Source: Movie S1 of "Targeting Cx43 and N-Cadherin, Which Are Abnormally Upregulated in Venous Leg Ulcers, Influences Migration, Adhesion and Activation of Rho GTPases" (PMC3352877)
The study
The authors examine junction proteins, including the gap junction protein Connexin43 (Cx43), in human skin wounds, then alter their levels in cultured 3T3 mouse fibroblasts and test what this does to the cells after scratch-wounding.

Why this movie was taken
It is part of the scratch-wound migration assay. A confluent monolayer was scratched and imaged from soon after wounding, every 5 min for 3 h, at 37°C and 5% CO2 with a 40× objective. Three labelled panels, left to right: Cx43sODN (sense oligodeoxynucleotide, control), Cx43asODN (antisense oligodeoxynucleotide designed to lower Cx43) and LiCl (lithium chloride; dose and rationale are not given in the text). Oligodeoxynucleotides were given at 20 µM for 2 h in serum-free medium, then replaced by medium with 10% serum. Images are greyscale with no fluorescent marker; the contrast method is not stated. The cell sheet starts at the bottom of each panel, with the cell-free scratch above. No clock or scale bar is printed.

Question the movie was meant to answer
Does treatment with Cx43 antisense or LiCl change how cells at the wound edge behave and move, compared with the sense control?

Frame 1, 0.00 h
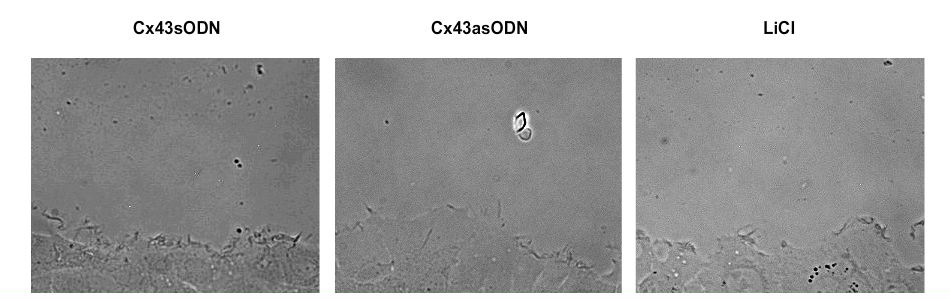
Fibroblasts at the edge of each scratched 3T3 sheet have lost their neighbours on one side and face open substrate. Such cells normally crawl into the gap: Rac and Arp2/3 drive branched actin growth that pushes out a flat lamellipodium, new adhesions anchor it, and myosin pulls the body forward. Protrusions that fail to adhere tend to fold back as ruffles. Cx43 couples neighbouring fibroblasts through gap junctions, and its cytoplasmic tail binds ZO-1 and other cytoskeleton-linked partners, so lowering it could alter both communication and motility. Cx43 turns over within hours, which makes antisense knockdown feasible. LiCl inhibits GSK-3 and stabilises β-catenin; in other cells it can raise Cx43, so it may serve here as the opposite perturbation, though that is my guess.

All three sheets are still at the bottom, with the wound open, and the edge cells already look active. Control cells carry dense, dark, crumpled folds along most of their margin, probably ruffles. Antisense cells have a fainter, flatter margin, with a few thin linear folds or fibres, suggesting thinly spread lamellae. LiCl cells show separate ruffled lobes. Two rounded cells in the antisense gap are probably loosened by scratching. One frame cannot separate treatment effects from uneven scratching.

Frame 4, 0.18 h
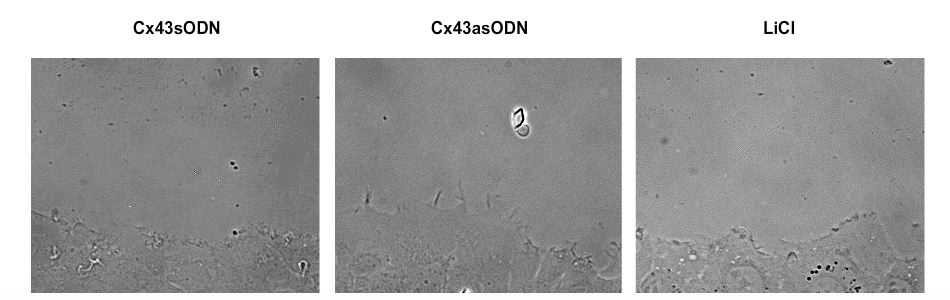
Edge fibroblasts are remodelling their actin faster than they are moving: over about 11 minutes the margins change form in all three sheets, with little net advance. In the LiCl sheet, dark granules beside a nucleus keep their position while the margin near them changes from thick folds to a thinner, beaded rim, so protrusion is not yet carrying the cell body forward.

Control cells lose much of their dense marginal folding. Curled folds instead appear behind the edge, first at one end of the sheet and later at the other. These are probably dorsal ruffles, which serum growth factors such as PDGF can induce in fibroblasts; a small focus change could exaggerate the shift.

Antisense cells now send several thin spikes beyond a smooth margin that bows inward between them. They could be actin-bundle protrusions, upright folds, or retraction fibres left by a brief extension between frames. None of this yet shows that Cx43 antisense speeds migration.

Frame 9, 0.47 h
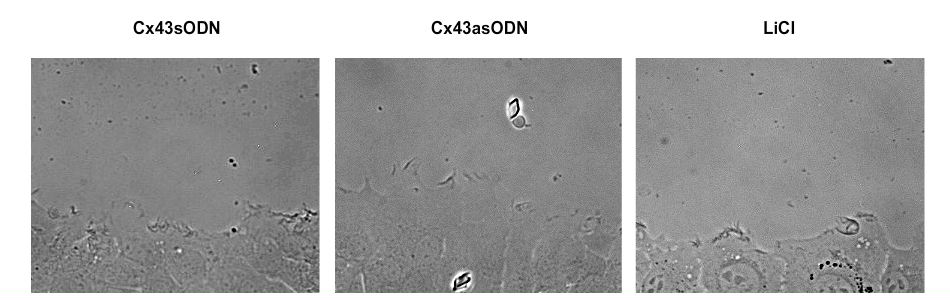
Edge fibroblasts now turn some of their protrusion into net advance, most clearly in the antisense sheet. Its whole field has shifted slightly toward the gap, rounded cells and debris included, but parts of the margin advance further than that, especially the stretch that lagged. Dark folds there break up and reform farther out within minutes, as expected if lamellipodia extend, partly fold back, then anchor and extend again. The spikes are also replaced rather than held, making short-lived folds or retraction fibres likelier than stable protrusions.

Control cells advance unevenly: one end of the sheet passes a particle that had sat at its edge, carrying dense ruffles, while the dorsal folds disappear. LiCl cells gain little ground. One lobe rolls into a thick curled ruffle beside a margin that has drawn back, suggesting that adhesion there fails to hold protrusion.

This fits faster spreading after Cx43 antisense, but one field per treatment cannot establish it over five recorded steps, which span about 25 minutes at the stated 5-minute interval.

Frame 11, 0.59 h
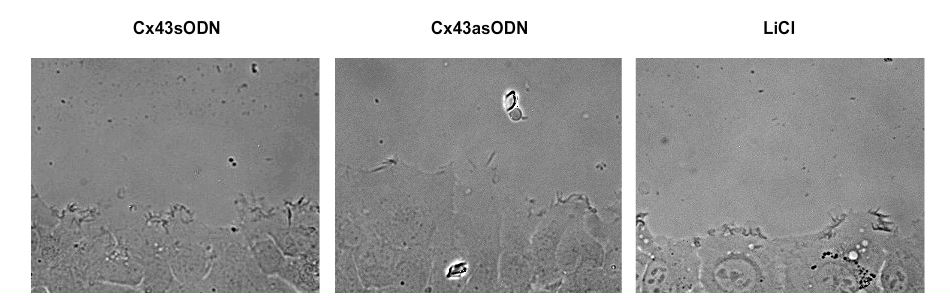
Edge fibroblasts may be using some ruffles to take up fluid as well as to crawl. In the LiCl sheet, the thick curled ruffle vanishes within one 5-minute step, and a large clear vesicle appears just behind it, then shrinks slightly. This fits a ruffle closing into a macropinosome, so my earlier reading of that curl as failed adhesion is less secure, although vesicles were already nearby. The LiCl margin still gains little ground, but the cell's dark granules and nucleus edge slightly forward.

Control cells push out ruffled lobes, while a recess beside the fixed particle barely moves, so traction is probably local.

Antisense cells build a new ruffled lobe on the lagging side. Elsewhere, most apparent advance matches the drift of the refractile bodies, which weakens the case for faster migration. One cusp lines up with a cell border, suggesting that some spikes mark where neighbours remain joined, with smooth lamellae bowing between them.

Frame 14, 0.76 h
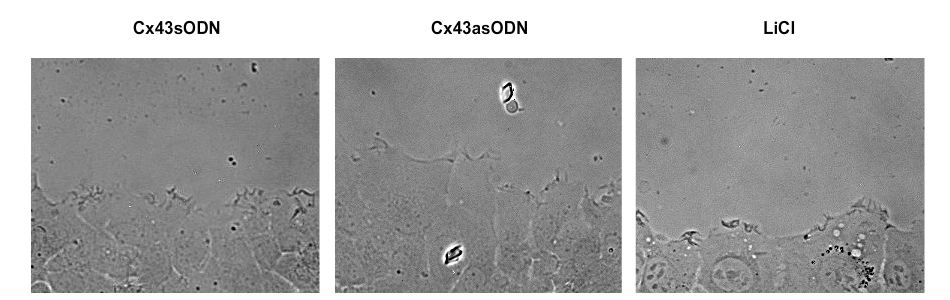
Control fibroblasts are now closing the deepest part of their wound edge. The recess that had stalled beside the fixed particle first creeps up to it and then passes it, so that the particle lies within the cell sheet. Neighbouring ruffled lobes advance too, suggesting that the earlier stall was a pause in a local protrusion cycle.

In the antisense sheet, the margin at its leading end outruns the drift of debris in the gap, and the refractile body over the sheet also moves farther than that debris. If it sits on the cells, they are probably carrying it forward, which partly restores the case for real advance. On the lagging side, the thick ruffle breaks up into a thin, beaded rim notched at a cell border. A border also reaches the front's cusp, supporting neighbour attachment there. Control cells gain comparably, so no antisense advantage is clear.

In the LiCl sheet, one cell extends a ruffled fan while the adjoining concave margin scarcely moves. More clear vesicles appear behind the fan, consistent with continued macropinocytosis, though uptake itself is not seen.

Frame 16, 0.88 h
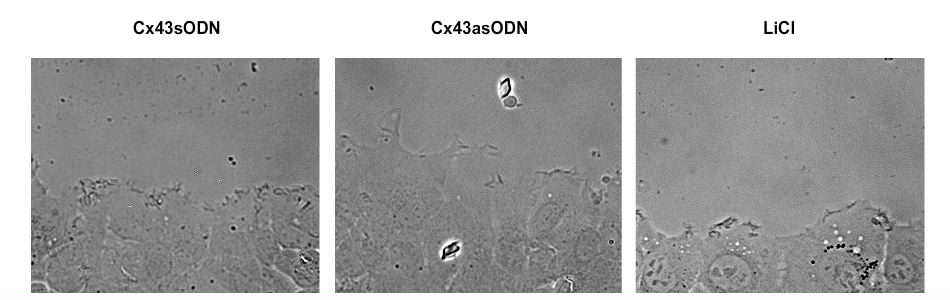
A fibroblast in the antisense sheet sends out a narrow, flat protrusion at the leading end. It appears within one 5-minute step, far faster than the drift, which suggests locally concentrated actin assembly. A particle just ahead of that margin ends up beside the protrusion's base, displaced sideways and toward the sheet against the drift. The cell may have bound it and pulled it inward by retrograde actin flow, though a simple push is possible. The neighbouring smooth margin and the refractile body over the sheet now move little more than the debris, while the lagging side advances further under a thin rim.

Control cells briefly line the former recess with dense ruffles, then thin them, as the flanking lobes gain modest ground.

LiCl cells keep cycling ruffles in place: a looped fold on one flank of the fan disappears, a thick curl forms on the other, and the front hardly moves. Several larger vesicles behind it look smaller, as maturing macropinosomes would, but no fold is seen becoming one.

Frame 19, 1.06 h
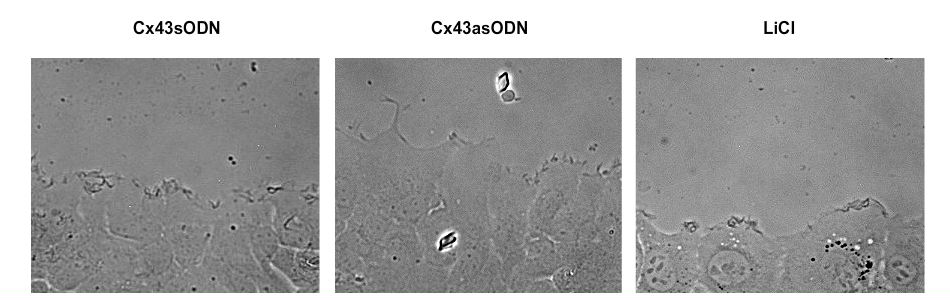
The antisense fibroblasts split their behaviour between a protrusion that fails to broaden and one that gains ground. At the leading end, the flat protrusion thins to a stalk by 1.00 h and has a forked tip by 1.06 h, its tip holding its lead over the drift. Its web has probably collapsed around an adherent core, while concave margins on either side suggest contractile actin arcs. The broad margin beside it moves little beyond the drift. On the lagging side, one cell's single fold becomes a bulging arc of short spikes that clearly outruns debris, mostly before 1.00 h; its nucleus seems to follow, suggesting traction is moving the cell body.

Control cells rearrange dense ruffles, with small gains on one side and almost none in the former recess or the opposite flank.

LiCl cells lose the fan's curl, and a neighbour forms a ring-shaped ruffle that then shrinks, possibly a closing macropinocytic cup. That neighbour's nucleus creeps forward while its margin barely advances.

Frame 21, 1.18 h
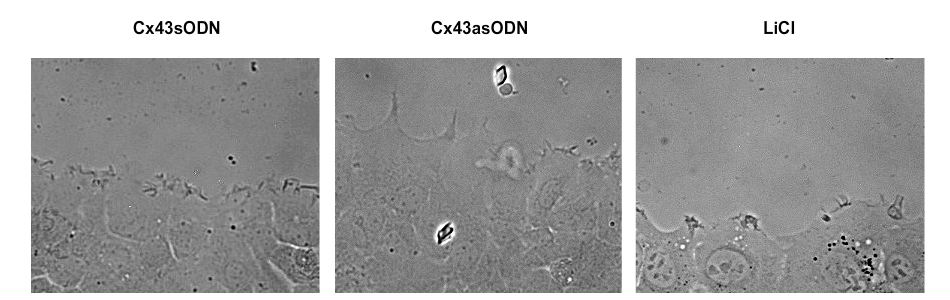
The antisense fibroblasts are moving the leading margin little under their own power, though one cell there sends out a new spike. The older stalk sheds its fork but only keeps pace with the drift. Beside it, low folds are replaced after 1.12 h by a tapering, broad-based spike far ahead of the margin. Between the two spikes the edge bows inward, as expected if contractile actin spans adherent points; the new spike may be an actin bundle or the remnant of a brief lamella. On the lagging side, the notch advances slightly beyond the drift. A pale, blurred ring near it is probably an out-of-focus floating body rather than a dorsal ruffle, since another blurred object appears over the open gap.

Control cells break dense folds into shorter ruffles, with modest gains in one lobe and the former recess.

LiCl cells replace the fan's fold with short spikes and a looped ruffle on its flank. Their nuclei and most of the margin creep forward by similarly small amounts, so the bodies are keeping up with the lamellae rather than catching up and shortening them.

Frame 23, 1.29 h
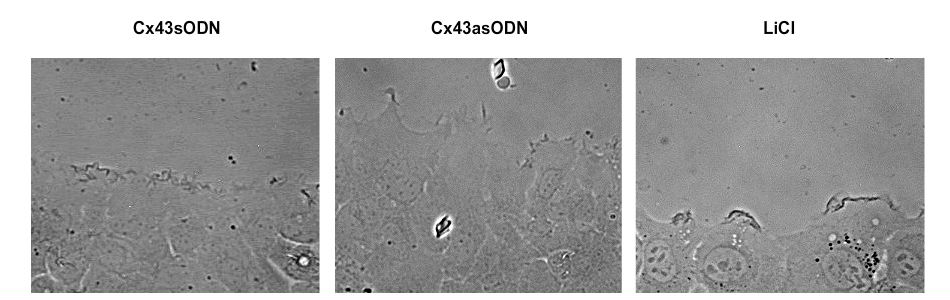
LiCl fibroblasts give their strongest sign yet of macropinocytosis. By 1.24 h the fan's looped flank ruffle and the dark fold on its opposite flank have gone, and a clear vesicle sits just behind each site; both vesicles then move inward, as new macropinosomes would, though closure itself is not seen. The fan's spikes give way to one continuous fold, and a neighbour's ruffle becomes a curved ridge. Actin assembly is probably now spread along each cell front, but the fan gains only slightly.

Antisense cells fail to hold their leading protrusions: the stalk hooks and shortens relative to the drift, and the tapering spike collapses into low folds while another straightens beside it. On the lagging side, margin and nucleus both outrun debris, so traction is moving the cell. The pale ring crosses the margin and disappears, confirming a floating body.

Control cells level their front as the former recess gains slightly; fading of the rim at both ends may be defocus.

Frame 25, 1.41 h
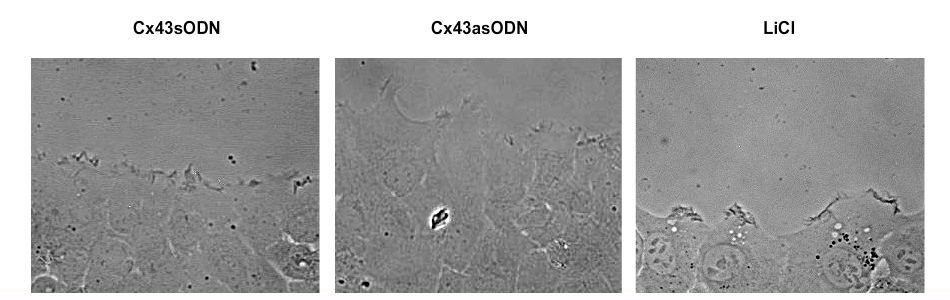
LiCl fibroblasts keep ruffling, and more of it probably ends in macropinocytosis. At 1.35 h a clear vesicle lies just behind the fan's fold and then moves inward; fresh vesicles also appear under the ruffles of two neighbours. Closure is still not resolved. The fan's continuous fold splits into two on its flanks, with only a small gain near one of them, while nearby nuclei keep creeping forward.

Antisense cells are filling the recess between the leading and lagging stretches: its margin clearly outruns the drift as the lagging cell redistributes its folds into a wider, low front. The leading stalk re-extends with a branched tip by 1.35 h, then partly shortens, while the concave edge beside it moves little beyond the drift. This supports unstable protrusion from a persistent anchor rather than simple withdrawal. The refractile pair in the gap leaves suddenly, so it was at most loosely attached.

Control cells rebuild ruffles at one end, gaining modestly there but hardly at the other. No antisense advantage is clear.

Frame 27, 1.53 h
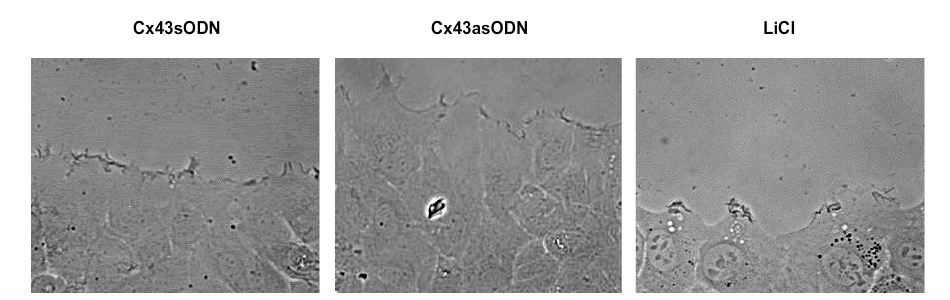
Antisense fibroblasts are extending their front across the recess as adjoining cells, each under its own low lamella. By 1.53 h the faint margin there carries a distinct line of folds that dips to a notch, with a cell border just behind it and another meeting the far end of the folds. Neighbours thus probably stay joined while their lamellae bow outward between contacts. This stretch and the lagging side gain slightly more than the debris drift. The leading stalk regains short branches but, like its concave margin, mostly keeps pace with drift.

Control cells join scattered ruffles into a more continuous ridge, then break one end into short spikes, with small gains around the former recess.

LiCl cells gain a little at their two smaller ruffled lobes, roughly as much as the control front gains in the same two steps, while the fan and the concave margins hardly move and the nuclei nearly pause. Advance here is therefore local to the ruffling lobes. The fan replaces one flank fold with thin spikes while neighbouring ruffles tighten into clumps. Fresh clear vesicles gather behind two ruffles, and one of the fan's fades, consistent with macropinosome formation and shrinkage, though a focus change could hide it.

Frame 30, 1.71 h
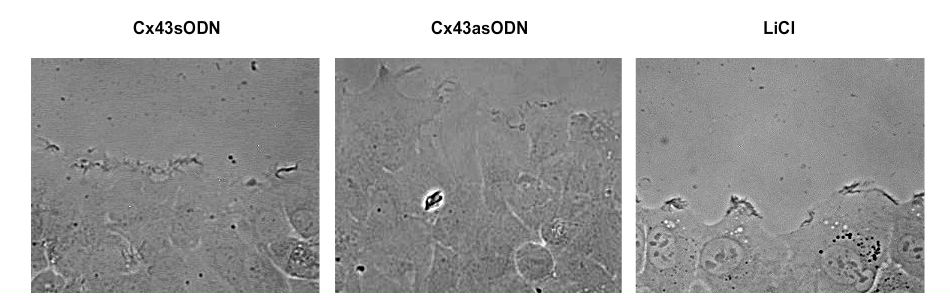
Control fibroblasts may now be motile behind the edge as well as at it. A small submarginal fold near a cell border grows into a fan of short folds and shifts toward the wound, which could be a dorsal ruffle or a follower cell's lamellipodium against its neighbour. At the edge, the ridge breaks into tufts. One stretch of folds then lies farther back, through retraction or rearward ruffle flow, so the front gains little.

A fibroblast well behind the antisense front is probably entering mitosis: its outline becomes bright and circular by 1.59 h, and by 1.71 h a faint dark bar crosses its middle, as chromosomes gathering on a metaphase plate would. Nothing is stained, so this is still tentative. At the front, the spiky junction between the leading concave margin and the recess clearly outruns debris, while the notch only matches the drift. The lagging end curls above a granular area.

LiCl cells relocate ruffling: the fan's flank fold strengthens, then a broad fold replaces it across the crown and opposite flank. Small vesicles persist behind the ruffles, and the central nucleus resumes creeping behind a lobe that gains slightly.

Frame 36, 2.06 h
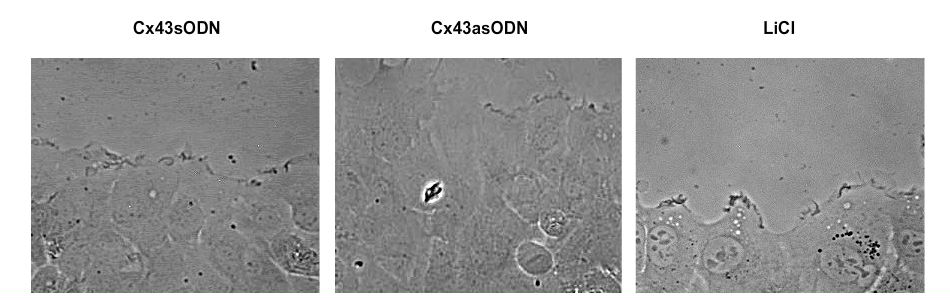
A fibroblast behind the antisense front is most likely in metaphase. The cell that rounded by 1.59 h stays circular, and the dark bar across its middle is sharper at 1.76 h and 2.06 h, when it also lies at a new angle. A plate of aligned chromosomes would look like this, and the turn suggests that the spindle is rotating within the round cell. The granular cell beside it becomes more compact and sharply bounded, perhaps rounding or dying. At the edge, the lagging side replaces its curl with ruffles and outruns the drift by 1.76 h, then stalls; the notch still roughly matches the drift.

Control cells link scattered folds into a thinner, more continuous rim, leaving a concave stretch with little net gain. The submarginal fan weakens without advancing, so a transient dorsal ruffle now fits better than a follower's lamellipodium. A pale spot behind a looped ruffle at 1.76 h, and a vesicle deeper inside at 2.06 h, suggest macropinocytosis here too.

LiCl cells build one long flank fold, then break it into short ruffles. A large vesicle appears behind them, and on average the margin gains about as much as in control over this interval.

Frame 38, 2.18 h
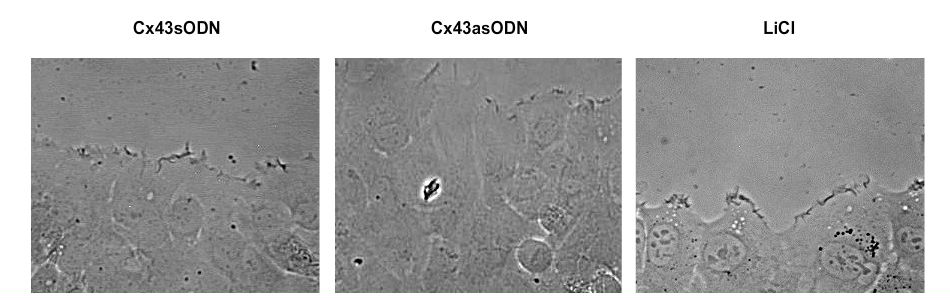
Control fibroblasts reorganise their protrusions without much net migration. The looped ruffle and the tuft beside it give way to one long, wavy fold with a short outward spike, as if local actin assembly had spread along that cell's front. Farther along, a double row of folds simplifies to sparse tufts at nearly the same front, so the inner row was probably ruffles sweeping back over the lamella. The vesicle behind the edge moves slightly farther inward, compatible with macropinosome transport.

LiCl cells similarly join separate ruffles into a long beaded fold along one flank. Clear vesicles remain behind the ruffles, while nuclei and margin hardly move.

Antisense cells on the lagging side spread a thin, spiky rim, and its far end gains slightly more than the drift. Behind it, the round cell has not divided. Its mid-cell bar is still present but stands more steeply, so the presumed metaphase plate has kept turning, as it would while the spindle settles its axis before chromosome separation.

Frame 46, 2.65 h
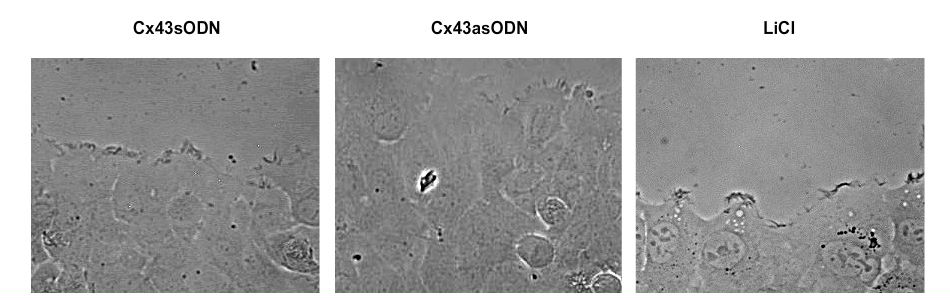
The antisense fibroblasts are now bringing their cell bodies forward behind protrusions that still come and go. The leading cell's nucleus and the refractile body over the sheet both outrun the fixed specks, so traction is probably moving that part of the sheet. The leading stalk shrinks to a trace by 2.35 h and then is lost; its front lies near or beyond the field edge, so its advance cannot be judged. The lagging front gains modestly, while the nucleus behind it elongates toward the gap, perhaps under cytoskeletal tension.

The round cell remains undivided with its steep mid-cell bar still visible, which keeps metaphase the best reading. It has been round for only about half an hour: repeated images make the labels run ahead of the 5-minute recording here. Its granular neighbour rounds with a bright rim. A control cell becomes similarly bounded, so this is not clearly an antisense effect.

Control cells break the wavy fold into tufts with small gains; their vesicle fades. LiCl cells condense one ruffle into an arch, and by 2.65 h a larger vesicle lies behind it, consistent with macropinocytosis. A fold fills their notch slightly, but the front barely advances.

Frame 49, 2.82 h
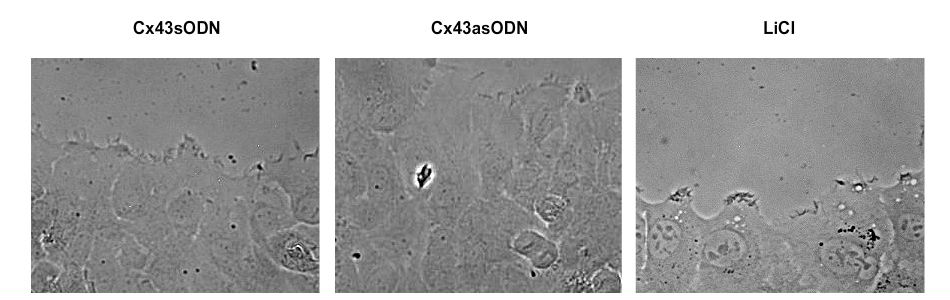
A fibroblast behind the antisense front has entered anaphase, the stage when the spindle pulls sister chromosomes apart. Its round body has stretched into an oblong, with a dark bar in one half lying across the long axis and a fainter, parallel bar in the other half, as two separating chromosome sets would. Both lie roughly parallel to the earlier single bar, which fits a metaphase plate that has split along the new long axis. Spindle elongation and polar relaxation of the cortex probably lengthen the cell. Only a shallow waist has formed, so cleavage is just beginning at most. One division says nothing about Cx43. The granular neighbour stays compact, with no sign of division.

The antisense sheet keeps advancing: the refractile body it probably carries moves clearly farther than the nearby dark speck, while lagging-side ruffles thin and gather into a clump at one end.

Control cells replace dense folds with finer spikes, with modest gains at one end. LiCl cells break their long flank fold into clumps near a bright vesicle, and a fold fills the notch slightly, but smooth concave margins elsewhere barely advance.

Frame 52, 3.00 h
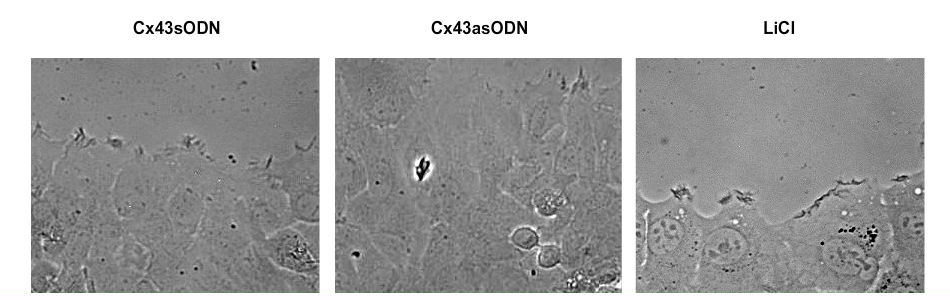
A fibroblast behind the antisense front has completed the visible cleavage of its division: the oblong cell is now two smaller, round daughters touching at a narrow neck. An actomyosin ring presumably pinched it in two within one recorded step, about 5 to 10 minutes, which confirms the anaphase reading; an intercellular bridge probably remains, but abscission cannot be seen. Counting the distinct 5-minute images, rounding to cleavage took about 40 minutes, and neither daughter has respread. The granular neighbour grows rounder, with bright vesicle-like inclusions, so stress or death looks more likely than mitosis, though its fate is open.

The antisense sheet still creeps forward, as its refractile body clearly outruns nearby specks, while the lagging cell's ruffle clump opens into tall spikes. Control cells gather fine spikes into tufts, gaining slightly at the ends. LiCl cells join separate flank folds into one long ridge and partly fill the notch, but the concave margins hardly move.

By the end, LiCl cells still ruffle vigorously but have gained only about half as much ground as control. On the lagging side, antisense cells have gained about as much as control once drift is removed, so one field each shows no antisense advantage.

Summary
Fibroblasts at a scratch edge crawl by pushing out actin-driven lamellipodia, anchoring them and pulling the cell body after them; protrusions that do not anchor fold back as ruffles. From 0 h, all three sheets remodelled their margins within minutes, but they turned this into advance unequally. Because many later images are repeated, labelled times stretch late events; durations below count distinct images at 5 minutes each.

Control cells engulfed a fixed particle by 0.76 h and kept advancing at a fairly steady pace, gaining about two nuclear lengths in all.

Antisense cells extended broad, thin lamellae with concave edges between spikes. Their leading front reached the field edge by 1.71–2.06 h, and cell bodies later followed, although much of the displacement was drift shared with debris. One cell behind the front rounded by 1.59 h, showed a metaphase-like bar that turned, was in anaphase at 2.82 h and had cleaved by 3.00 h, about 40 minutes after rounding.

LiCl cells ruffled continuously, carried clear vesicles, probably macropinosomes, and gained about one nuclear length. Nuclei and margin moved forward by similar amounts.

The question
The movie answers this partly. LiCl cells differ most clearly from control: their front gains about half as much. The lag is greatest in roughly the first 50 minutes (to 0.59 h), when it hardly moves, and later advance is carried by ruffled lobes while concave margins trail. Antisense cells change edge form, with flatter lamellae and fewer dense ruffles early (0.00–1.29 h), but the starting margins already differed. Their front travels farthest in the raw frames. After removing debris drift, the lagging side gains about as much as control, and the leading stretch had gained less than control by 1.53 h. My early suggestion of faster antisense spreading is therefore not supported by this field. In the companion Movie S2, Cx43 shRNA cells do advance faster than vector cells. Elsewhere results differ: Cx43 siRNA sped scrape closure in some human dermal fibroblasts [PMC5855826], while Cx43-knockout mouse fibroblasts closed wounds more slowly despite protruding more [PMC3194834]. One field per treatment, unmeasured Cx43 and no LiCl vehicle control prevent attribution to Cx43.

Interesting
1. LiCl cells repeatedly show clear vesicles behind vanished ruffles (0.59, 1.24–1.41 h). GSK-3 inhibitors increase macropinocytosis in other cells [PMC11139033], so LiCl may divert ruffles into fluid uptake. I am fairly confident of macropinosomes but doubtful that lithium causes them: control cells here have some, and both vector and Cx43 shRNA cells in Movie S2 show similar vesicles without lithium. Test with 70 kDa fluorescent dextran, the macropinocytosis inhibitor EIPA, a selective GSK-3 inhibitor and a NaCl control.

2. LiCl cells ruffle vigorously for little advance, and their concave margins (2.06, 3.00 h) suggest contractile actin arcs between sparse anchors. The poor yield is fairly clear; its cause is a guess. Test with live paxillin and actin reporters, traction microscopy and mild myosin inhibition.

3. An antisense cell divides close behind the migrating front, and its plate turns before anaphase, suggesting that the spindle adjusts its axis inside a crowded, moving sheet. Division is near certain; any link to Cx43 or wounding is unsupported. The granular neighbour is probably stressed or dying. Test with histone-reporter imaging of many fields, scoring division rate, spindle angle and death against distance from the wound, with Cx43 rescue.

